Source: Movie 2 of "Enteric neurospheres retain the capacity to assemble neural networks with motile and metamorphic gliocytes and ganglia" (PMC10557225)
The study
The authors dissociate the intestine of gestational day 14 mouse fetuses (FVB/N background) and culture all the cells together in neurosphere medium (NSM, serum-free, with EGF and bFGF) or self-renewal medium (SRM). Enteric neural stem cells are collected this way as ball-like aggregates called neurospheres. The authors compare the two media and film what the cultures do over time.

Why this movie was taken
It is part of the basic description of live neurospheres in culture. Two enteric neurospheres were filmed in a culture well filled with NSM. It is a single-panel, greyscale, transmitted-light view with no fluorescent marker. The paper describes NSM cultures as discrete neurospheres scattered among relatively sparse adherent background cells. Images were taken every 6 min for 19 h on an automated microscope and assembled into a video; no clock is visible in the first and last frames. Scale bar 100 µm.

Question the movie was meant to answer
How do two neighbouring neurospheres behave over time in culture, and does each remain a separate unit?

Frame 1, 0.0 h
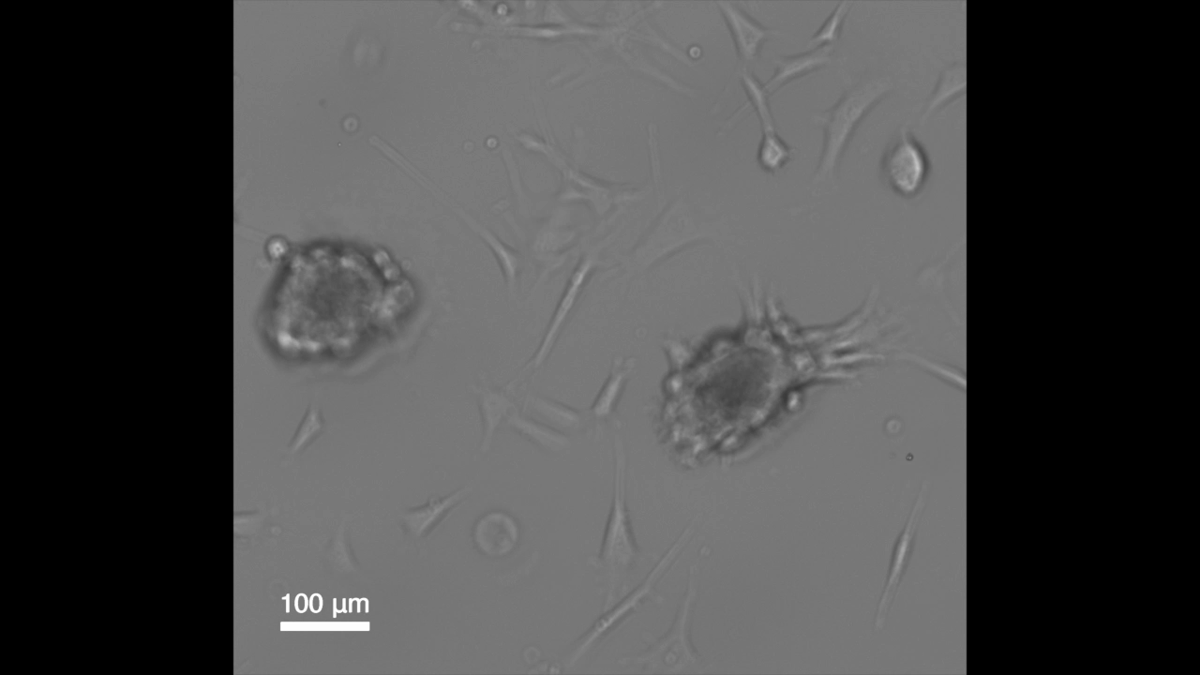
Two enteric neurospheres sit about 270 µm apart on a sparse lawn of gut cells, still separate units. Each is a ball of many cells, roughly 150 µm across, packed densely enough that its core transmits little light. In other work, spheres grown from unsorted mouse gut mixed neural crest-derived cells (progenitors, neurons, glia) with non-crest cells [PMC4370605]. Cell–cell adhesion, probably including N-cadherin, holds them together. In this medium bFGF is needed for sphere formation, while EGF suppresses neurite wiring [PMC9496868]. Because the whole fetal intestine was dissociated, the spindle-shaped and stellate cells around them are probably mostly mesenchymal, fibroblast or smooth-muscle-like, though glia or migrating crest cells can look similar without a marker.

The spheres differ in how they engage the substrate. One is compact, with rounded cells at its rim and little visible outgrowth. Its neighbour extends a fan of processes, up to about 100 µm long, mostly from the side facing away from the first sphere. Since spheres in this medium are typically neuriteless, these are more likely glial or mesenchymal processes, or elongated cells migrating out or in, but a single frame cannot tell which. That anchored side may exert traction on the sphere.

Several adherent cells occupy the gap, but no continuous bridge is evident. The film tests whether the spheres stay put, move independently, or meet and merge, which matters because a merged sphere would no longer represent one founding group of cells.

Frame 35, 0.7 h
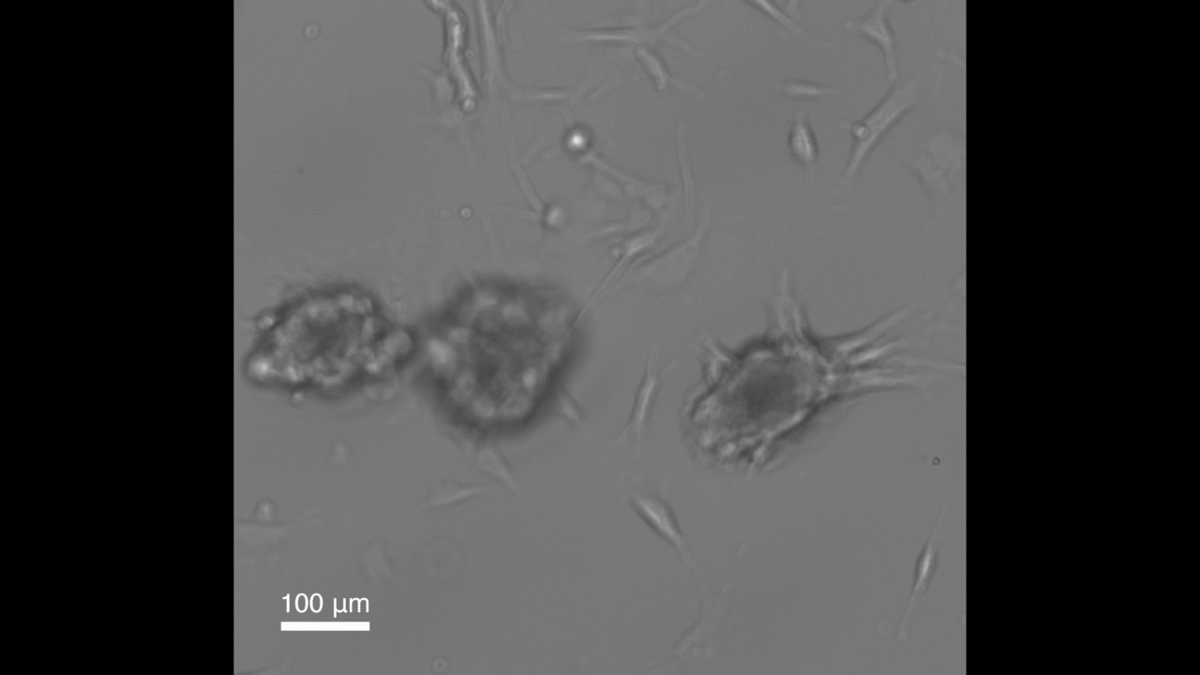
A third neurosphere has joined the field, most likely a floating aggregate that drifted in. It is absent at 0.6 h and lies beside the compact sphere by 0.7 h, too abrupt for assembly in place. It is about 180 µm wide and blurred, so it probably sits above the lawn, unattached. The two margins seem to touch, but a dark cleft separates them; contact is not yet adhesion or fusion.

The compact sphere crept some 25 µm toward its anchored neighbour over the first 0.6 h, so rim cells may be exerting weak traction. Its outline also narrowed, through reshaping or rolling. Its apparent jump of about 70 µm away as the newcomer appeared is mainly a stitching mismatch: the fine granules beside it and a dark speck fixed to the dish shift with it. It therefore shows no sign of having been pushed. The process-bearing sphere held its place on the substrate, consistent with its outgrowths anchoring it.

Several lawn cells also changed shape at that step, one rounding up and respreading, so more time may have passed than labelled.

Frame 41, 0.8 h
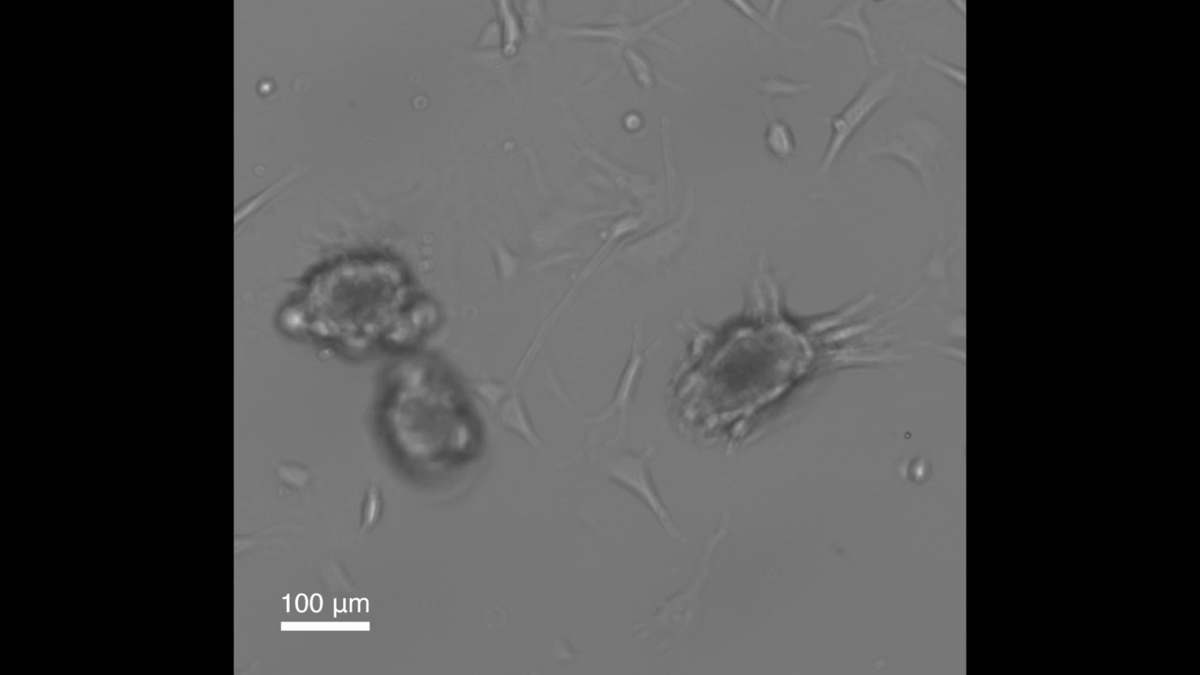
A blurred aggregate still lies against the compact sphere, yet the two remain separate units, with a dark boundary at a narrow contact. It now sits roughly 50° farther round the sphere, tapers toward the contact and covers about 40–50% less area. If it is the same visitor, it has swung and rolled or compacted within one image interval; replacement by another floating aggregate is just as likely. Either way, contact in projection does not show that cadherins have bound.

The compact sphere shows clearer fine protrusions on the side away from the newcomer, so it is probably gripping the substrate there. Its apparent return toward the process-bearing sphere is mostly corrected stitching, because the granules beside it return with it. The process-bearing sphere keeps its fan of outgrowths.

Nearby lawn cells again rounded, spread or migrated more than 6 min would normally allow, so the interval may be longer than labelled.

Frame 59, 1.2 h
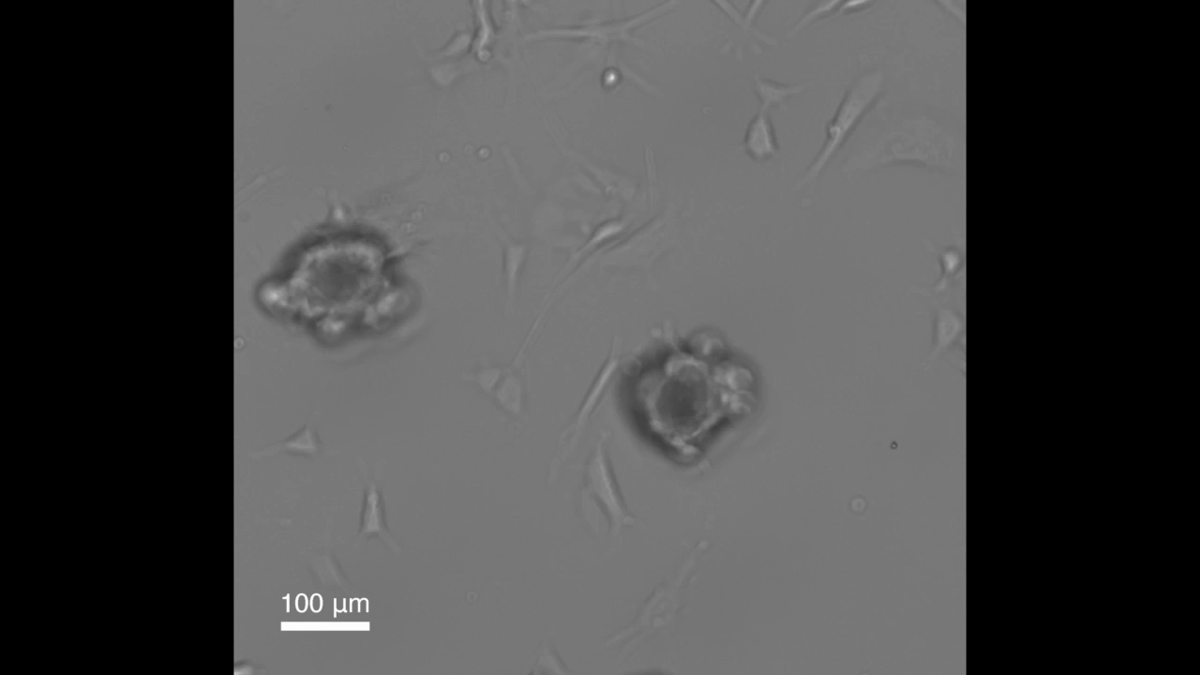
The process-bearing sphere has lost its grip and rounded up. Its fan was intact at 1.1 h; by 1.2 h the processes are gone and clusters of round cells cap that side. The body shifted about 55 µm relative to lawn cells, away from the fan and toward the compact sphere. This fits adhesions failing under actomyosin tension, with processes retracting and the sphere recoiling, though rolling could contribute. Rounded cells and part of a blurred, probably floating object appeared beside the fan just beforehand, so a collision or flow may have dislodged it. Replacement by another aggregate cannot be excluded.

The newcomer left abruptly by 0.9 h, with no visible bridge or tearing of the compact sphere, so any contact was weak and reversible, if it was adhesive at all. The compact sphere kept its shape and nearly its place, probably still held by its fine protrusions. The two spheres remain separate, about 230 µm apart at their rims.

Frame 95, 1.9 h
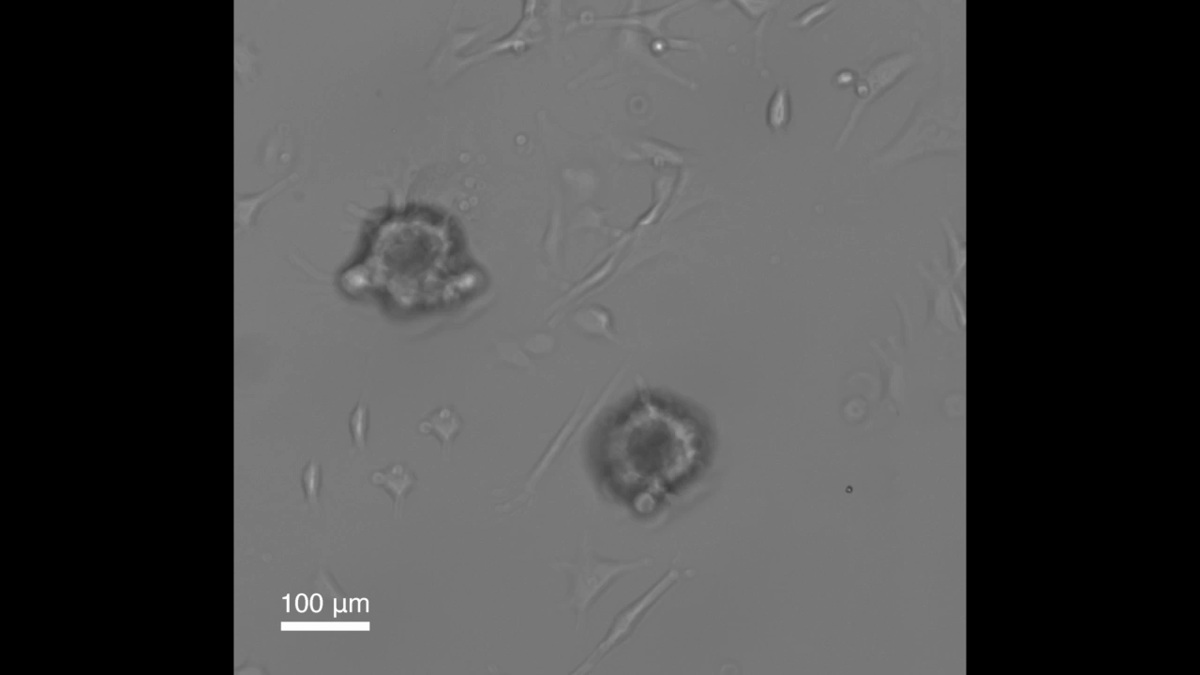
The process-bearing sphere is settling into a smoother ball. The rounded cells that capped it after its processes vanished have mostly gone from its outline by 1.4 h, and a single round cell sits at one pole from 1.6 h. Cadherin adhesion and cortical tension could draw rim cells back in, though rolling could also hide them. It puts out a short stub but no new fan, so its hold on the substrate is probably still limited.

The compact sphere has reshaped into a dome with two prominent lobes of rounded cells, while fine processes persist on the opposite side, suggesting uneven grip or tension. It has also begun to creep toward its neighbour, by about 25 µm between 1.2 and 1.8 h relative to a fixed speck on the dish. Below it, a lawn cell rounded up and respread within minutes, without a clear division.

The much larger approach at 1.9 h is a stitching mismatch: lawn cells moved with each sphere, and two cells appear twice with the same offset. The spheres remain separate.

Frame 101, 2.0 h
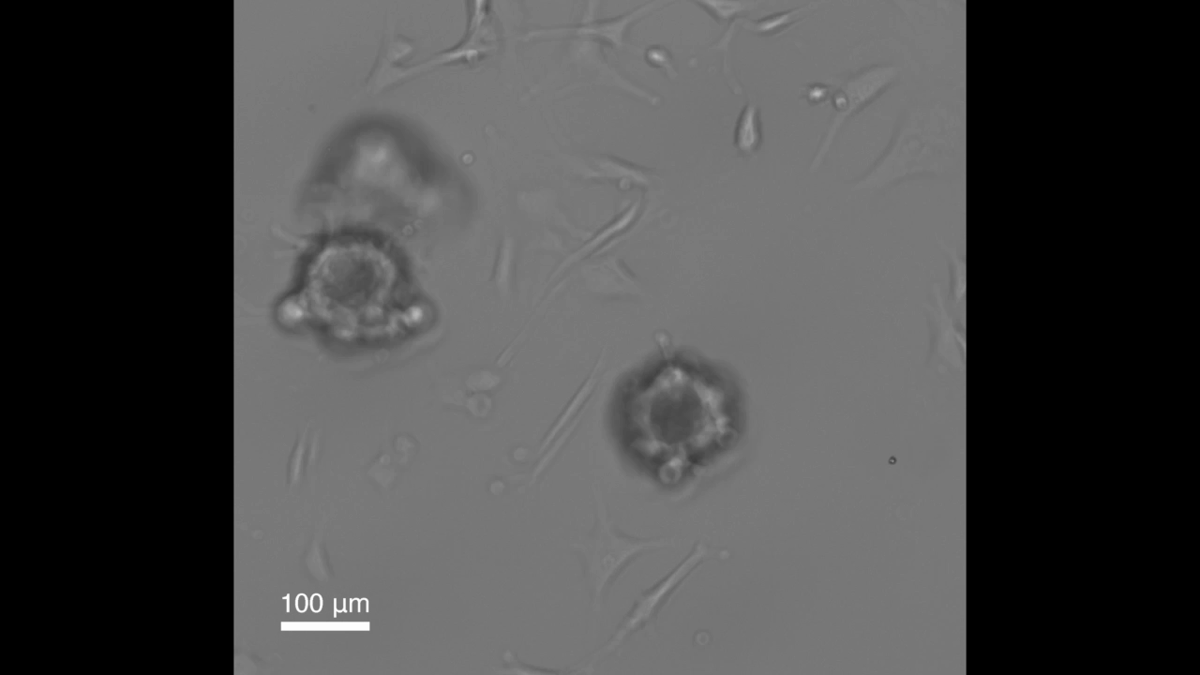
A large aggregate, probably floating, has again come to lie beside the compact sphere, against the side bearing its fine processes. It is absent at 1.9 h, about 190 µm wide and strongly blurred, so it is probably carried by the medium above the lawn. It may be the earlier visitor, but identity cannot be established. The compact sphere keeps its dome, both lobes and some processes, with no visible bridge or pull, so overlap in projection is not evidence of adhesion.

The formerly process-bearing sphere keeps its round cell at one pole, while its opposite stub now stands out about 30 µm with a swollen tip. This could be a cell squeezing out or a process probing for grip.

The spheres' apparent separation again mostly follows shifts in nearby lawn cells, and the duplicated cells are gone, supporting a corrected stitching mismatch rather than migration. The two remain separate.

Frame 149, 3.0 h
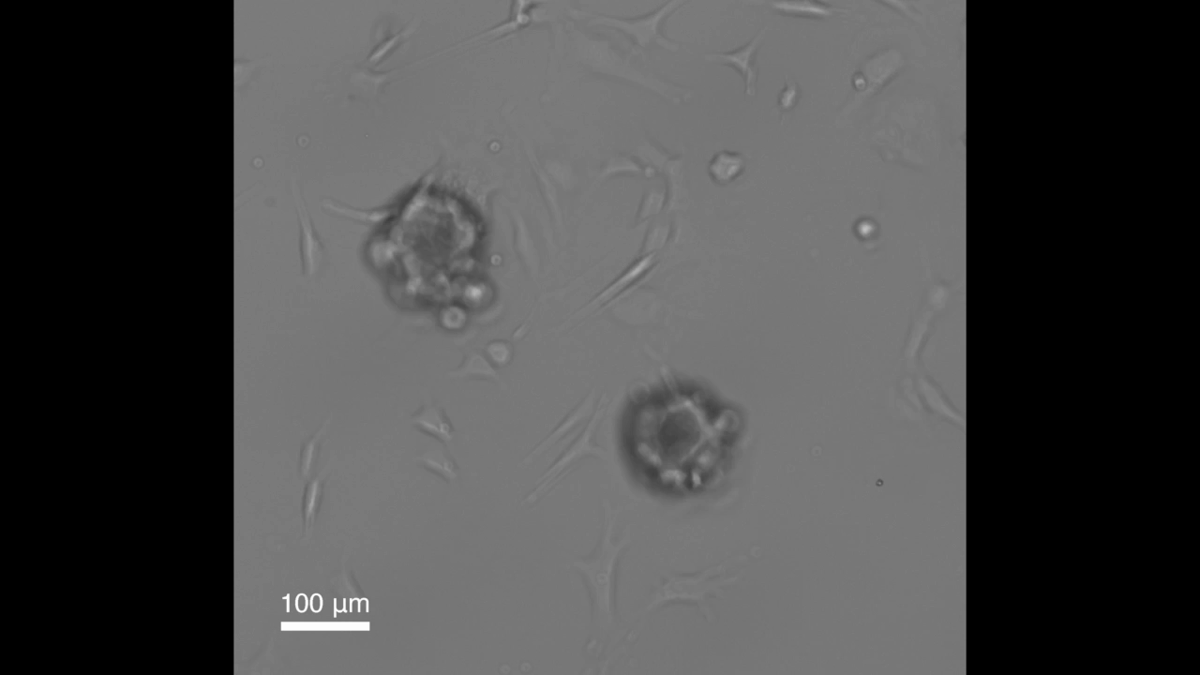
The compact sphere is now moving across the lawn toward its neighbour. It shifts by about 65 µm relative to nearby adherent cells, in small successive steps, so stitching alone does not explain it. Its body narrows, the two-lobed dome becomes a more lopsided cluster, and a round cell stands out at the lower rim by 3.0 h. A thicker process on the far side lengthens to about 75 µm. It may be a trailing tether stretched by the moving body, or active outgrowth. Unequal adhesion and actomyosin tension probably drive the motion, though rolling could contribute.

Two further aggregates appeared at 2.2 h, one against a lobe, and were gone by 2.4 h without visible damage to it. Contact alone therefore did not cause lasting fusion.

The other sphere stays roughly in place. A round cell now bulges from its side, and fine processes extend where the stub was, suggesting it is probing the substrate again. The two spheres remain separate.

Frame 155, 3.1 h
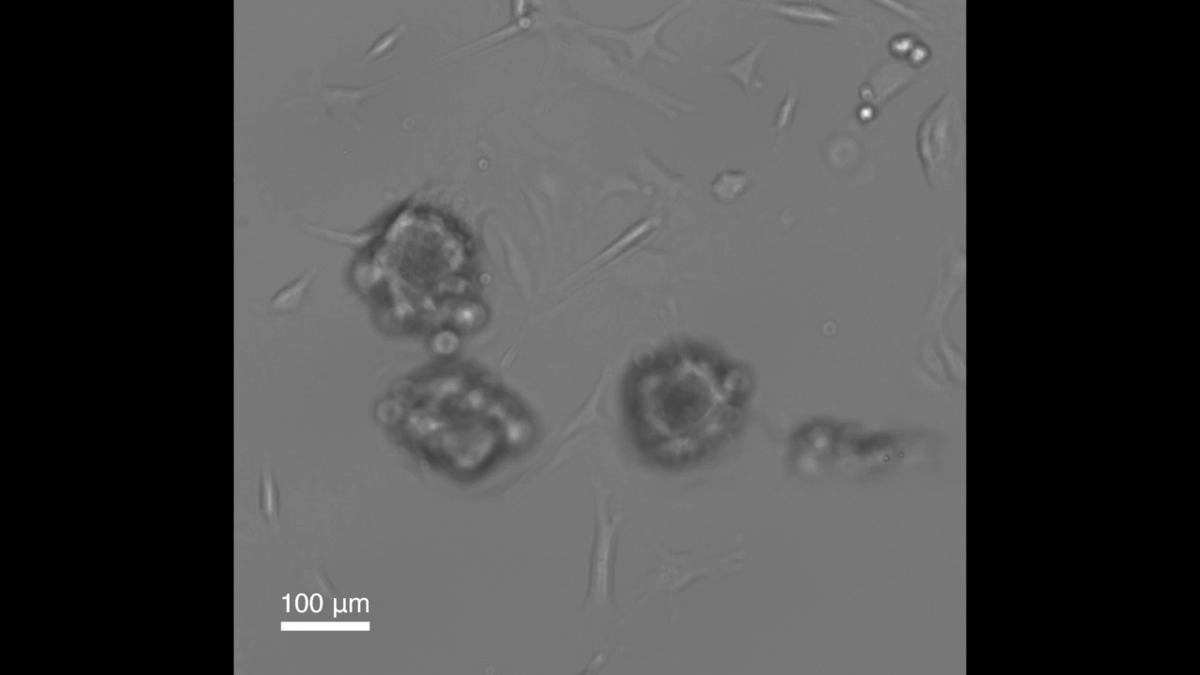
A new aggregate has come to rest against the compact sphere, giving it another chance to merge, but it is not fused yet. The newcomer, about 180 µm across, was absent moments earlier, so fluid flow probably carried it in. It meets the compact sphere at the single round cell on that sphere's lower rim. Surface cadherins could begin binding there, but both outlines stay distinct, and earlier visitors left without lasting attachment. A second, blurred and elongated cluster, also probably floating, lies beyond the other sphere.

The two original spheres keep their organisation: the compact one retains its lobes and far-side process, the other its bulging side cell. Their centres are only about 20 µm closer, near 335 µm apart, and part of that step may be stitching, so the slow approach continues without a jump. Lawn cells have changed shape, and bright round cells appear beside one flattened cell, possibly mitotic, dying or newly settled. Such turnover again suggests more elapsed time than labelled.

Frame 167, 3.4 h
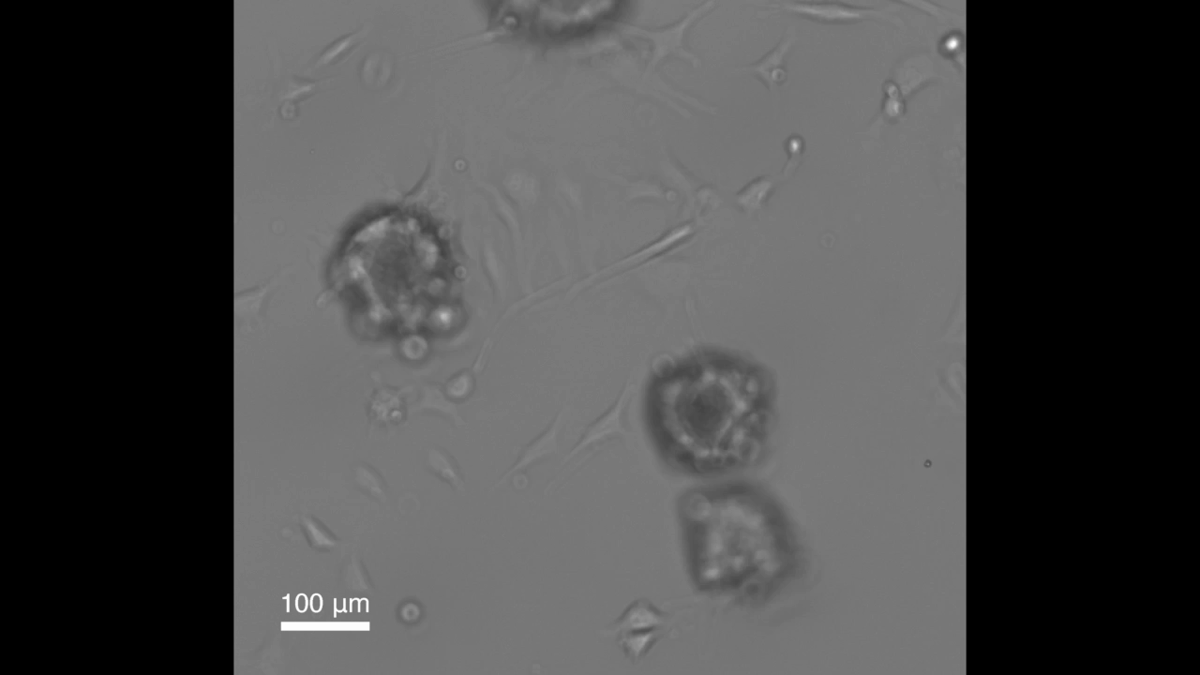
The aggregate touching the compact sphere's rim cell has left by 3.3 h, again without fusion. The rim cell stays in place, so any cadherin contact was too weak to hold. The exposed ground carries a granular, rounded cell that flattens by 3.4 h; it may have been shed by the visitor or simply hidden beneath it. By 3.4 h another aggregate, about 135 µm wide, abuts the other sphere, but a cleft keeps them distinct.

The compact sphere is rounding up. Its long far-side process has shortened to a stub, consistent with failed adhesion and retraction; a trailing tether remains possible. Its lobes are less prominent, while a thin attachment persists along its upper edge.

Below the other sphere, a spindle-shaped lawn cell has been replaced by a mirror-image pair with a dark cleft, probably daughters respreading after division, though mitosis itself was not seen.

The original spheres' wider spacing mainly reflects stitching, since nearby lawn cells shift with each and a stellate cell appears duplicated. They remain separate.

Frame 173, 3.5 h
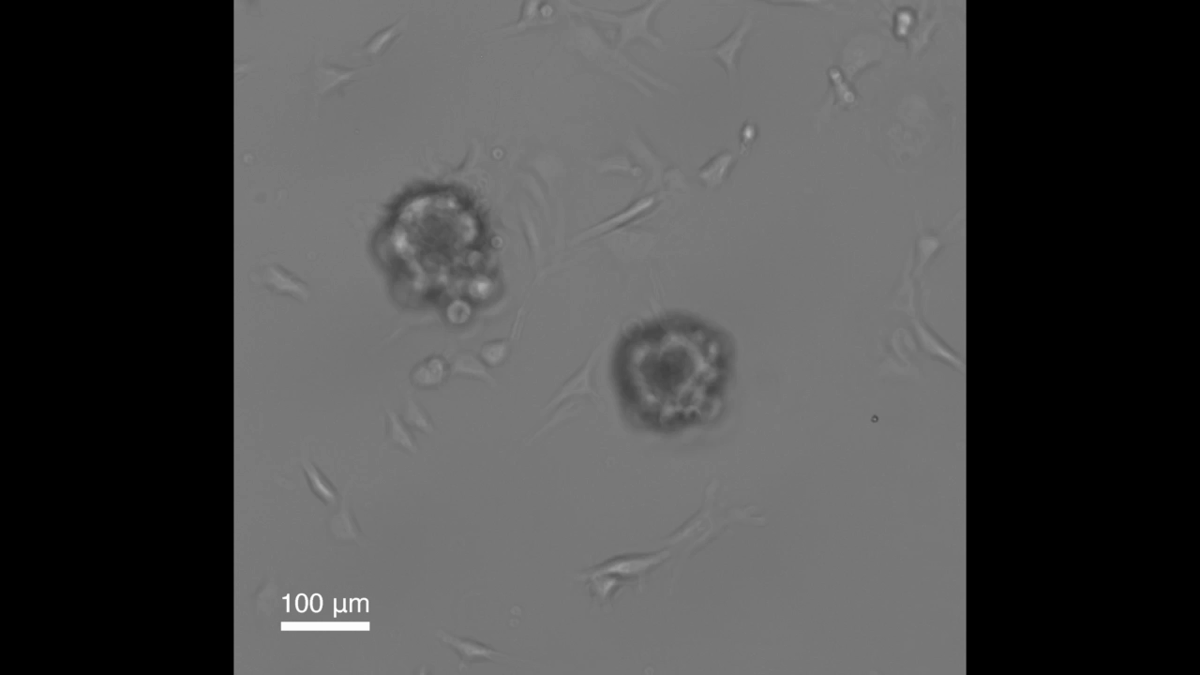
Another contact has ended without fusion. The aggregate abutting the process-bearing sphere has left, as has the large one at the edge of the field. No bridge or torn rim marks the contact site, so cadherin bonds probably never became strong enough to resist fluid flow. That sphere keeps its dark core, rounded rim cells and a fine process toward the lawn.

The compact sphere still carries its single rim cell, but its far-side stub is no longer visible and its upper attachment looks thinner, probably continuing the retraction.

Beneath the compact sphere, the granular lawn cell has become smoother and more compact. In the suspected daughter pair, one cell has elongated into a spindle while the other remains small beside it. This fits respreading after division without proving it. An elongated cell now visible nearby may have lain under the visitor.

The spheres appear about 90 µm closer, but nearby lawn cells shifted with each and the duplicated stellate cell is gone, so this is mainly corrected stitching. They remain separate.

